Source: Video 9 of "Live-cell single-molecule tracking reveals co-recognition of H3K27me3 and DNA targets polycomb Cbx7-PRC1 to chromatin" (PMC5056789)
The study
The authors track single molecules of the Cbx family proteins (Cbx2, 4, 6, 7, 8), subunits of the Polycomb complex PRC1, in living mouse embryonic stem cells, and use knockout cells and mutant proteins to test what brings them to chromatin.

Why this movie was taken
It is one of a set with each Cbx protein filmed in Eed-/- cells. Eed is a core component of PRC2, the complex that places the histone mark H3K27me3. Here the cells stably express HaloTag-Cbx2 at basal level (no doxycycline), sparsely labelled with the fluorescent HaloTag ligand JF549 (shown in green), so individual spots are meant to be single labelled molecules. Single panel, inclined (HILO) illumination, one focal plane (a 2D projection of 3D motion). 200 frames, 30 ms exposure with no dark interval; printed clock 0 to 5970 ms. Scale bar 2 µm. The nucleus is not outlined in the frames.

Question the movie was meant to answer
How do single Cbx2 molecules move in cells lacking Eed, and what share of them is stationary, slowly moving or fast moving?

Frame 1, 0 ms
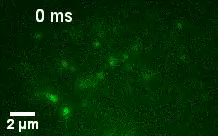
Cbx2 molecules in this Eed-/- stem cell appear as about ten separate JF549-labelled spots, some compact and some smeared, so the population already looks mixed in mobility. Cbx2 is a chromatin-reading subunit of canonical PRC1, which helps keep developmental genes silent. Its chromodomain can bind H3K27me3, the mark made by PRC2, while its AT-hook and basic regions can contact DNA, and its C-terminal box joins it to RING1B and the rest of PRC1. Without Eed, PRC2 cannot maintain H3K27me3, so the test is how much chromatin binding Cbx2 keeps when its histone cue is lost.

A molecule held on chromatin should stay nearly still through a 30 ms exposure and form a tight spot, whereas a freely diffusing one could travel about half a micrometre and blur. The compact spots, including the brightest, are therefore candidates for bound Cbx2, and the elongated spot and diffuse patch may be moving or out-of-focus molecules. The brightest could also hold more than one molecule, or be dye trapped outside the nucleus, whose edge is not marked. One frame cannot establish binding; that depends on which spots hold their position in the following exposures.

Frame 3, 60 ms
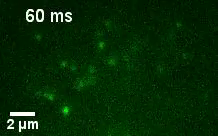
Cbx2 is now separating into held and mobile molecules, and some of it stays put even without PRC2 activity. The brightest spot, the compact one of the close pair, its fainter partner and a spot near the centre of the group each keep their position within about 0.1 µm. That fits attachment to chromatin, perhaps through Cbx2's DNA-contacting regions or its PRC1 partners, although 60 ms shows only a short stay and trapped dye would look the same.

Other molecules move more. One above the centre stays put for 30 ms, then appears about 0.3 µm away, while another beside the diffuse patch probably shifts by up to half a micrometre per exposure, if it is the same molecule throughout. A few faint signals appear or vanish between exposures, as expected of fast Cbx2 crossing the focal plane, though blinking or bleaching could also do this.

The diffuse patch persists in place, so a single freely diffusing molecule is now unlikely; several molecules or out-of-focus signal fit better.

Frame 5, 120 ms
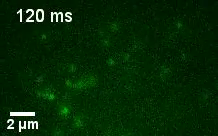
Cbx2 binding is dynamic as well as mixed: some molecules stay held while another is lost abruptly. The brightest spot, the fainter member of the close pair, the bright end of the elongated signal and a spot at the far edge of the group all stay within about 0.1-0.2 µm, so Cbx2 can still be confined for at least 120 ms without PRC2 activity, consistent with chromatin binding.

The compact member of the pair holds through 90 ms, then disappears. It may have unbound and diffused away, but bleaching or blinking would look the same. The new spot about 1.5 µm away, beside the diffuse patch, is too distant to link to it confidently.

Two outlying molecules each drift by a few tenths of a micrometre per exposure, probably as slowly moving Cbx2. Another spot appears only at 120 ms near the brightest one, as a fast molecule entering focus might. The patch briefly resolves into two bright points before blurring again, strengthening the several-molecule explanation.

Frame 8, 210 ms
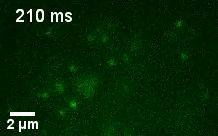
Cbx2's stationary and mobile fractions are now easier to tell apart without PRC2 activity. The surviving member of the former close pair, the central spot and its faint neighbour, and the far-edge molecule each stay within about 0.1-0.2 µm. A fifth, barely visible before, brightens in place, probably a held molecule coming into better focus. Confinement for about 200 ms, longer than free diffusion would allow, supports binding that does not need H3K27me3, perhaps through DNA or PRC1 contacts.

The brightest Cbx2 signal no longer looks stably held: it stays through 150 ms, dims and shifts at 180 ms, and by 210 ms a faint spot lies nearby while a bright compact one sits almost 1 µm away. Either it was released, or a mobile neighbour came to rest there; their paths come too close to say which.

Above the centre, two signals overlap and then separate, fitting mobile molecules crossing in projection. The outlying molecule nearest the clock still drifts a few tenths of a micrometre per exposure.

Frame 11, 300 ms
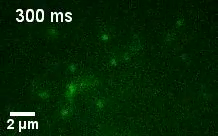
Cbx2 remains split between long-held and rapidly changing molecules. The former pair's survivor, the central molecule and its faint neighbour, and the far-edge molecule still keep to within about 0.1-0.2 µm. Confinement now reaches 300 ms for the best-followed, which strengthens the case for H3K27me3-independent binding, although trapped dye is not excluded. A fifth holds through 270 ms and then fades in place, probably by defocusing or blinking.

Two molecules called mobile earlier have slowed. Of the two signals above the centre, one persists nearly still for 90 ms while its partner disappears. The molecule near the clock moves about 0.3 µm, then less per exposure. Either could be engaging chromatin transiently.

The bright compact Cbx2 signal smears by 240 ms, so any rest there was brief. Spots then reappear 0.5-1 µm apart, one against the diffuse patch, but crowding prevents secure linking. Another molecule appears at 300 ms with no clear predecessor, as expected for entry into focus.

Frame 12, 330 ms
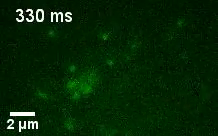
Cbx2's mobile fraction turns over within one exposure while part of the held fraction stays put, so the two states coexist in this cell without H3K27me3. The former pair's survivor, just above the diffuse patch, barely moves, and the far-edge molecule stays within about 0.1 µm, extending the confinement of both to 330 ms. The formerly mobile molecule above the centre also stays put, for about 120 ms now, and the one beneath the clock shifts less than 0.2 µm and sharpens, so transient chromatin engagement remains plausible for both.

The central molecule steps about 0.25 µm, more than before, and its faint neighbour nearly disappears. The step could be loosening of binding, local chromatin motion or localization error; the neighbour's loss could be release, defocus or bleaching.

Two lower molecules vanish from their positions. A blurred spot about 1 µm from one could be the same molecule diffusing quickly, or a new arrival. Beside the patch, the single bright signal gives way to three, which supports several Cbx2 molecules there but prevents secure linking.

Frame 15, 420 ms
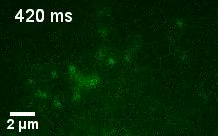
Cbx2's held fraction persists while some mobile molecules leave, so the mixed behaviour continues without H3K27me3. The far-edge molecule and the former pair's survivor each stay within about 0.1-0.2 µm, reaching 420 ms of confinement. The central molecule also remains within about 0.2 µm, so its earlier step did not lead to release. Its faint neighbour returns at nearly the same site and stays there for 60 ms, which favours blinking or defocus over unbinding, though a new molecule cannot be excluded. Another Cbx2 appears at 360 ms on the side of the patch away from the centre and then barely moves, as a molecule newly captured by chromatin might.

The molecule above the centre loosens again, smearing and shifting 0.3-0.4 µm per exposure as it fades, so its pause was probably transient engagement. The lowest one jumps about 0.9 µm in 30 ms, if it is the same molecule, then vanishes, fitting fast diffusion. The one beneath the clock fades in place, which bleaching or release could explain.

The patch merges into one broad glow, then seems to stretch into branches. The tip of one branch is the pair's survivor at its old site; the rest is consistent with several rearranging molecules rather than one stable assembly.

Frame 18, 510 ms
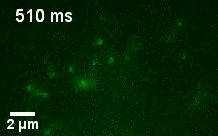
Cbx2 keeps its held fraction while the mobile fraction turns over quickly, still without H3K27me3. The far-edge molecule stays within about 0.1 µm, now for 510 ms, and the central one within about 0.2 µm, so the evidence for H3K27me3-independent binding strengthens. The central molecule's faint neighbour flickers at its site. The former pair's survivor also keeps its position against the patch as the nearby branches disappear. It was held there before the branches formed, so it is probably held independently of whatever forms the patch.

Above the centre, one Cbx2 shifts about 0.5 µm by 480 ms, then stays nearly still and sharpens by 510 ms, as early capture by chromatin might look, although 30 ms is too short to establish it. Two others near the edges appear in only one exposure each, and the lowest at 420 ms vanishes, fitting fast diffusion through focus or blinking. A visitor beside a slowly shifting molecule at 480 ms is gone by 510 ms.

The patch contracts to one rounder glow, again suggesting several rearranging or out-of-focus molecules.

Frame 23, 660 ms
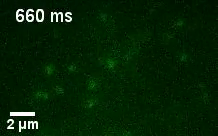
Cbx2's long-held fraction persists without H3K27me3, while the crowded group loosens and mobile molecules keep turning over. The far-edge molecule stays within about 0.1 µm and the former pair's survivor, the compact one left of the patch, within about 0.2 µm, so both have now been confined for 660 ms, favouring stable binding to chromatin. A third, below the far-edge one, stays within about 0.2 µm. The central molecule creeps about 0.3 µm and broadens, which could be local chromatin motion, looser binding or defocus.

The capture suspected above the centre at 510 ms did not last: that Cbx2 moves 0.3-0.5 µm per exposure and is gone by 630 ms. Another, left of the patch, alternates larger shifts with a near-still step, as brief chromatin contacts might produce. One signal appears only at 570 ms, fitting fast diffusion through focus.

The patch gives way to a bright spot beside a haze, fades to a broad glow, and by 660 ms leaves two separate spots about 1.6 µm apart. This supports several molecules passing through, not a stable assembly, although bleaching may contribute to its dimming.

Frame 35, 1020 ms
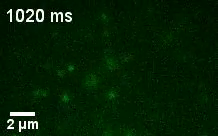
Cbx2's long-held fraction outlasts most of the mobile molecules without H3K27me3, but it is not permanent. The compact Cbx2 left of the central glow, the former pair's survivor, keeps within about 0.2 µm and has now held for 1020 ms. A molecule at the upper margin stays as confined, and an elongated signal at the lower left, possibly two neighbours, stays within about 0.2 µm. Local chromatin motion allows small wander like this. Two molecules on the side far from the clock hold their sites but fade: the lower one weakens after 870 ms, while the far-edge one goes dark at 780 ms, returns at 870-930 ms and is barely visible at 990 ms. Returning to the same site favours blinking or defocus over release; the lower one's fading could be bleaching.

Beneath the clock, one Cbx2 appears to travel about 1 µm by 840 ms, then stays within about 0.3 µm, as chromatin engagement might look. However, a faint signal reappears at its starting site, so two molecules could be involved.

Brief visitors at 780 and 840 ms fit fast diffusion through focus. A smeared signal at 960 ms and a compact one about 1 µm away at 1020 ms may be one molecule coming to rest.

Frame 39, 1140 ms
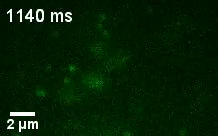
Cbx2 shows strong confinement, slower movement and fast diffusion side by side in these 120 ms, still without H3K27me3. The compact molecule left of the central glow stays within about 0.1 µm, now held for 1140 ms. The Cbx2 that had slowed beneath the clock passes about 0.6-0.8 µm from it: nearly still until 1050 ms, then moving 0.3-0.6 µm per exposure, so the engagement that began near 840 ms lasted only about 200 ms. Upper-margin and lower-left signals also hold; the lower-left one becomes compact, perhaps because one of two neighbours bleached or left focus.

Below the left-hand pair, a confined Cbx2 shifts about 0.4 µm by 1110 ms and is replaced by a broad smear at 1140 ms. This resembles release into diffusion, though defocus or a passing molecule could explain it.

Another, right of the glow, appears to jump about 0.9 µm, then approaches and merges with the glow, so any rest at 1020 ms was fleeting. Above, a signal shifts roughly 1 µm per exposure, if one molecule, fitting fast diffusion.

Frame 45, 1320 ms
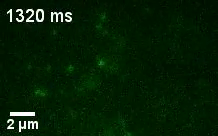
Cbx2's longest-held molecule persists without H3K27me3, while its neighbour shows a shorter pause followed by loosening. The compact molecule left of the central glow stays within about 0.2 µm, reaching 1320 ms of confinement. Its neighbour just below, the Cbx2 that was moving at 1080-1110 ms, holds within about 0.2 µm from 1140 through 1230 ms, shifts about 0.3 µm in each of the next two exposures, then disappears. A second stop after the one that ended near 1050 ms fits brief, repeated chromatin engagement, although bleaching or defocus could cause the final loss. A far-side molecule near the lower edge also holds through 1290 ms, then vanishes without first moving.

Beside the glow, a Cbx2 signal visible by 1290 ms sharpens nearly in place at 1320 ms, possibly an early capture. A bright molecule seen below only at 1290 ms, and another that seems to shift about 1 µm between 1170 and 1200 ms, fit fast diffusion.

The lower-left signal is elongated again, weakening my suggestion that one of two neighbours had bleached.

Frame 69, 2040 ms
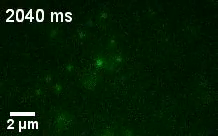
Cbx2 keeps several long-lived contacts without H3K27me3, and one of them seems to have formed within the movie. The signal beside the glow, suspected at 1320 ms of early capture, stays within about 0.2 µm through 2040 ms, so stable capture now looks likely. The compact molecule to its left also holds within about 0.2 µm, for about 2 s since the movie began, and the upper-margin one has held for roughly 1.4 s. Such stays fit chromatin binding through DNA or PRC1 contacts, although trapped dye is not excluded.

Above the glow, a Cbx2 is nearly still at 1680-1800 ms, lies about 0.35 µm away by 1920 ms, then stays put again, like slow chromatin motion or rebinding nearby.

The lower-left signal stretches beyond 1 µm, then loses one end abruptly after 1800 ms and leaves a compact spot. This is best explained by two held neighbours, one of which bleached or was released after about 1.8 s at its site. Bright Cbx2 below at 1440 and 1680 ms has no counterpart at the same position 120 ms later, fitting diffusion. The lower haze keeps its place, probably from out-of-focus Cbx2.

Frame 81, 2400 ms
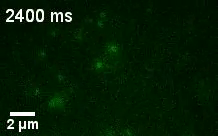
Cbx2's longest-followed contact ends here, while others persist without H3K27me3. The compact molecule left of the glow stays within about 0.2 µm through 2310 ms, roughly 2.3 s of confinement since the movie began, then is gone at 2340 ms. Its signal falls to background in one exposure and it does not loosen visibly first, as expected of a single dye. Bleaching is therefore as plausible as release, and the stay is only a minimum binding time. Smeared signals over 1.5 µm away at 2340 ms are too distant to link to it.

The Cbx2 captured beside the glow near 1320 ms remains within about 0.2 µm, now for over 1 s, as do the upper-margin and lower-left signals. Above the glow, two shifting signals give way to one by 2160 ms, which then wanders only about 0.2-0.3 µm. One molecule may have become bound, but their identities are uncertain. A new neighbour of the upper-margin molecule appears at 2310 ms and holds to 2400 ms, a possible early capture.

At the lower left, the smears of 2340-2370 ms give way at 2400 ms to a broad bright signal roughly 1 µm away, with two compact ones nearby, fitting fast Cbx2 moving through focus.

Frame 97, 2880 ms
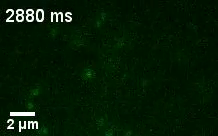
Cbx2's best-resolved capture now ends, while others outlast it without H3K27me3. The molecule beside the glow stays within about 0.2 µm through 2730 ms, roughly 1.4 s after its apparent arrival, and its compact signal is lost in the next exposure. A faint smear lies about 1 µm away at 2760 ms and about 0.5 µm away at 2790 ms, and a bright spot about 1.1 µm away at 2880 ms. Any of these could be that Cbx2 released into diffusion, but bleaching plus unrelated arrivals fits equally well.

The molecule above the glow wanders by 0.1-0.3 µm until 2790 ms and then gives way to a faint haze, as loosening or defocus might look. The upper-margin molecule and its new neighbour both hold, strengthening the neighbour's early capture, as does one beneath the clock.

At the lower left, two Cbx2 signals are resolved: one stays within about 0.2 µm, while its partner drifts and is then replaced by a signal about 1 µm away. The broad signal and other brief left-hand visitors are gone from their sites by 2490 ms, fitting fast diffusion.

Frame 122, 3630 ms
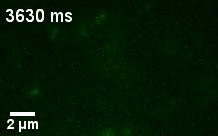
Cbx2 gains new long-held molecules here while a mobile one alternates between stopping and travelling, still without H3K27me3. On the side far from the clock, a faint Cbx2 appears at 3090 ms at an empty site and stays within about 0.2 µm through 3630 ms, and a fainter one settles near the centre. Both could be captures by chromatin or bound molecules drifting into focus. The lower-left Cbx2 stays within about 0.2 µm after its partner disappears by 3000 ms, so it does not depend on that neighbour. The upper-margin pair also keeps its position; its newer member has stayed about 1.3 s, strengthening its case for stable capture. The molecule beneath the clock holds but is faint and elongated by 3630 ms, as defocus or looser binding might look. Two signals at the lower edge keep their sites too.

The bright Cbx2 at 2880 ms is gone from its site 120 ms later, replaced by a broad signal about 1.5 µm away. Another bright signal appears at 3240 ms where the captured molecule beside the glow had been, stays within about 0.5 µm to 3360 ms, lies farther along by up to 1.3 µm per exposure at 3390-3480 ms, then holds within about 0.2 µm until 3570 ms before vanishing. One molecule making two brief contacts would explain this, though successive visitors could too.

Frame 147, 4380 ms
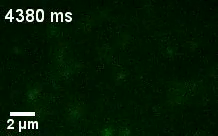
Cbx2 keeps its recently arrived long-held molecules without H3K27me3, as some older contacts weaken. The far-side Cbx2 present since 3090 ms brightens but stays within about 0.3 µm through 4380 ms, about 1.3 s of confinement, and the one near the centre does the same. This favours binding to chromatin; the brightening of a molecule already in place suggests that it is moving toward focus. A faint neighbour of the far-side molecule is visible from about 3840 ms, and another faint one at the left margin holds from about 3750 to 4380 ms.

The lower-left Cbx2 now wanders up to about 0.4 µm and intermittently broadens, as locally moving chromatin, looser binding or defocus might look. The upper-margin pair loses its newer member after 3690 ms, following about 1.4 s at its site, and the other fades to a faint flicker until about 4350 ms, which suits bleaching after long illumination. The lower-edge pair and the one beneath the clock remain.

Broad signals at 4140 and 4260 ms lie about 2 µm apart, fitting fast visitors. Because diffusing Cbx2 blurs and leaves focus, the stationary share is easily overstated from what remains visible.

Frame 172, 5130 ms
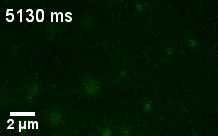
Cbx2 keeps adding long-held molecules while mobile ones pass through, still without H3K27me3. The far-side Cbx2 flickers but stays within about 0.3 µm, so its confinement since 3090 ms reaches 2 s, and the central molecule, wandering only about 0.2 µm, matches it. The far-side molecule's neighbour about 2 µm away, faint at 4500 ms, brightens in place, which suggests a bound molecule coming into better focus rather than a new arrival. These stays strengthen the case for retention through DNA or PRC1 contacts. Another molecule appears toward the lower edge at 4890 ms and keeps within about 0.2 µm for 240 ms, a possible early capture.

A broad signal stays within about 0.5 µm from 4740 to 4890 ms, gives way to a haze, and lies about 2 µm away at 5010 ms, then stays nearly in place. It could be one Cbx2 alternating between diffusion and brief confinement, or successive molecules. Because the broad signal can stay still, breadth alone does not show fast motion and may reflect defocus.

The lower-left signal resolves into two at 4890 ms, then weakens. At the upper side, spots at 5010, 5070-5100 and 5130 ms lie about 1 µm apart in succession, as one mobile Cbx2 or several visitors might.

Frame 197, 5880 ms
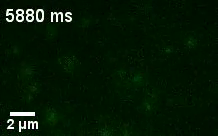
Cbx2 ends the movie still mixed, with long-held molecules beside rapidly replaced ones in a cell lacking H3K27me3. The far-side Cbx2 first seen at 3090 ms stays within about 0.3 µm, bringing its confinement to roughly 2.8 s, the longest uninterrupted stay so far, and its neighbour, faintly visible since about 3840 ms, reaches about 2 s. The molecule suspected of early capture at 4890 ms also keeps its site, now for about 1 s, so stable capture is likelier. Such retention could come from DNA or PRC1 contacts.

A new Cbx2 beside the central one barely moves between 5760 and 5880 ms, a possible fresh capture. The broad signal that stopped at 5010 ms holds through 5370 ms, then is gone by 5430 ms, fitting temporary confinement followed by release, defocus or bleaching. Later signals lie 1-4 µm away, too distant to link. Another broad one at the lower left, present since about 5070 ms, drifts about 0.35 µm, fitting slow movement or local chromatin motion.

Stationary, slow and fast behaviours all occur, but their shares require pooled tracks, because fast Cbx2 is easily missed and bleaching cuts stays short.

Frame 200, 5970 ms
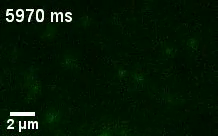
Cbx2 keeps both its held and its mobile molecules to the last exposure in this Eed-/- cell. The far-side molecule and its neighbour stay within about 0.1-0.2 µm over this interval, reaching roughly 2.9 s and 2.1 s at their sites, as the central one also holds. The Cbx2 beside it sharpens by 5940 ms and keeps its site, so its suspected capture has now lasted about 200 ms, although defocus could have hidden an earlier arrival.

Below this pair, the Cbx2 held since 4890 ms fades nearly in place and is gone by 5940 ms. A diffuse signal nearly 3 µm away then is too distant to link, so bleaching or defocus is as likely as release. On the left, a blurred visitor seen only at 5910 ms fits fast diffusion, while a broad signal wanders back and forth by 0.2-0.4 µm, resembling slow chromatin-coupled motion more than transport.

PRC2 loss therefore does not abolish Cbx2 confinement here, probably because DNA or PRC1 contacts remain. Whether it reduces the bound share requires comparison with wild-type cells.

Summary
Cbx2 is a chromatin-reading subunit of PRC1. Its chromodomain can bind H3K27me3, but DNA contacts and PRC1 partners may also hold it. In this Eed-/- cell, where PRC2 cannot maintain that mark, Cbx2 stayed mixed in behaviour throughout. Some molecules were confined from the first exposure: the surviving member of an early close pair stayed within about 0.2 µm from 0 to 2310 ms and vanished in one exposure, and a far-edge one kept its site to at least 930 ms before fading. One apparently captured near 1290 ms remained until 2730 ms. An upper-margin signal kept its site from about 600 to 4350 ms, and a far-side molecule held from 3090 to 5970 ms. Between them, other Cbx2 shifted by tenths of a micrometre per exposure, paused briefly, or appeared for a single exposure. A crowded group and glow present early had largely dispersed by 2880 ms. The visible population thinned and dimmed, probably partly through bleaching, while new arrivals continued. These stays suggest chromatin binding without H3K27me3, but confinement alone does not identify the partner or the site. In other work, CBX2 was mostly lost from Polycomb target genes in mouse cells lacking JARID2 and the Polycomb-like PRC2 subunits (PMC10168607), so the held molecules need not be on the usual targets.

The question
The movie answers this partly. Stationary, slowly moving and fast-like Cbx2 all occur without Eed. Stationary molecules are clearest at 0-2310, 1290-2730 and 3090-5970 ms. Slower or intermittent movement shows at 60-420, 840-1290 and 3240-3570 ms. Fast diffusion is the least certain: apparent jumps of about 1 µm and one-exposure visitors at 420, 1170-1200 and 5910 ms fit it, but linking is ambiguous. The shares cannot be read from this movie. Fast molecules blur and leave focus, bleaching shortens stays, and bright held ones are easiest to follow. A rough count shows the problem: 62% of spots here have a counterpart within 0.25 µm in the next exposure, between histone H2A (77%) and a freely moving HaloTag control (31%), but the wild-type Cbx2 value changes from 28 to 57% when only brighter spots are counted. Pooled tracks from many cells, including wild-type, are needed. When SUZ12 was removed from other mouse ES cells, the bound fraction of PRC1 subunits PCGF2 and RING1B fell modestly while their share of stable binding did not change significantly (PMC7873255), so a reduced but persistent bound share would be plausible for Cbx2.

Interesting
1. Cbx2 signal recurs in one region until about 2400 ms while its shape changes. This could be a Polycomb condensate or DNA-rich domain that molecules exchange through, or simply out-of-focus molecules. Confidence is low. Tests: co-image RING1B and a DNA marker in 3D, and use condensation-deficient Cbx2.

2. Some Cbx2 pauses for roughly 60-200 ms, then moves again, as above the centre at 210-420 ms, near the left-hand molecule at 840-1290 ms (two pauses) and near the centre at 3240-3570 ms (two pauses). Brief DNA sampling during target search could do this; the CBX8 chromodomain binds DNA directly, through residues largely conserved in CBX2 (PMC6411926). Confidence is moderate for the pauses and low for the cause. Tests: hidden-Markov analysis of many tracks with AT-hook, chromodomain and C-box mutants.

3. Cbx2 flickers or slowly brightens at fixed sites, notably at the far edge at 780-930 ms and on the far side after 3090 ms. Dye blinking or defocus is likeliest, but local rebinding could keep a site occupied. Confidence in rebinding is low. Tests: HaloTag-H2B and fixed-cell controls, multifocal imaging, and two-colour labelling to detect replacement by a different molecule.

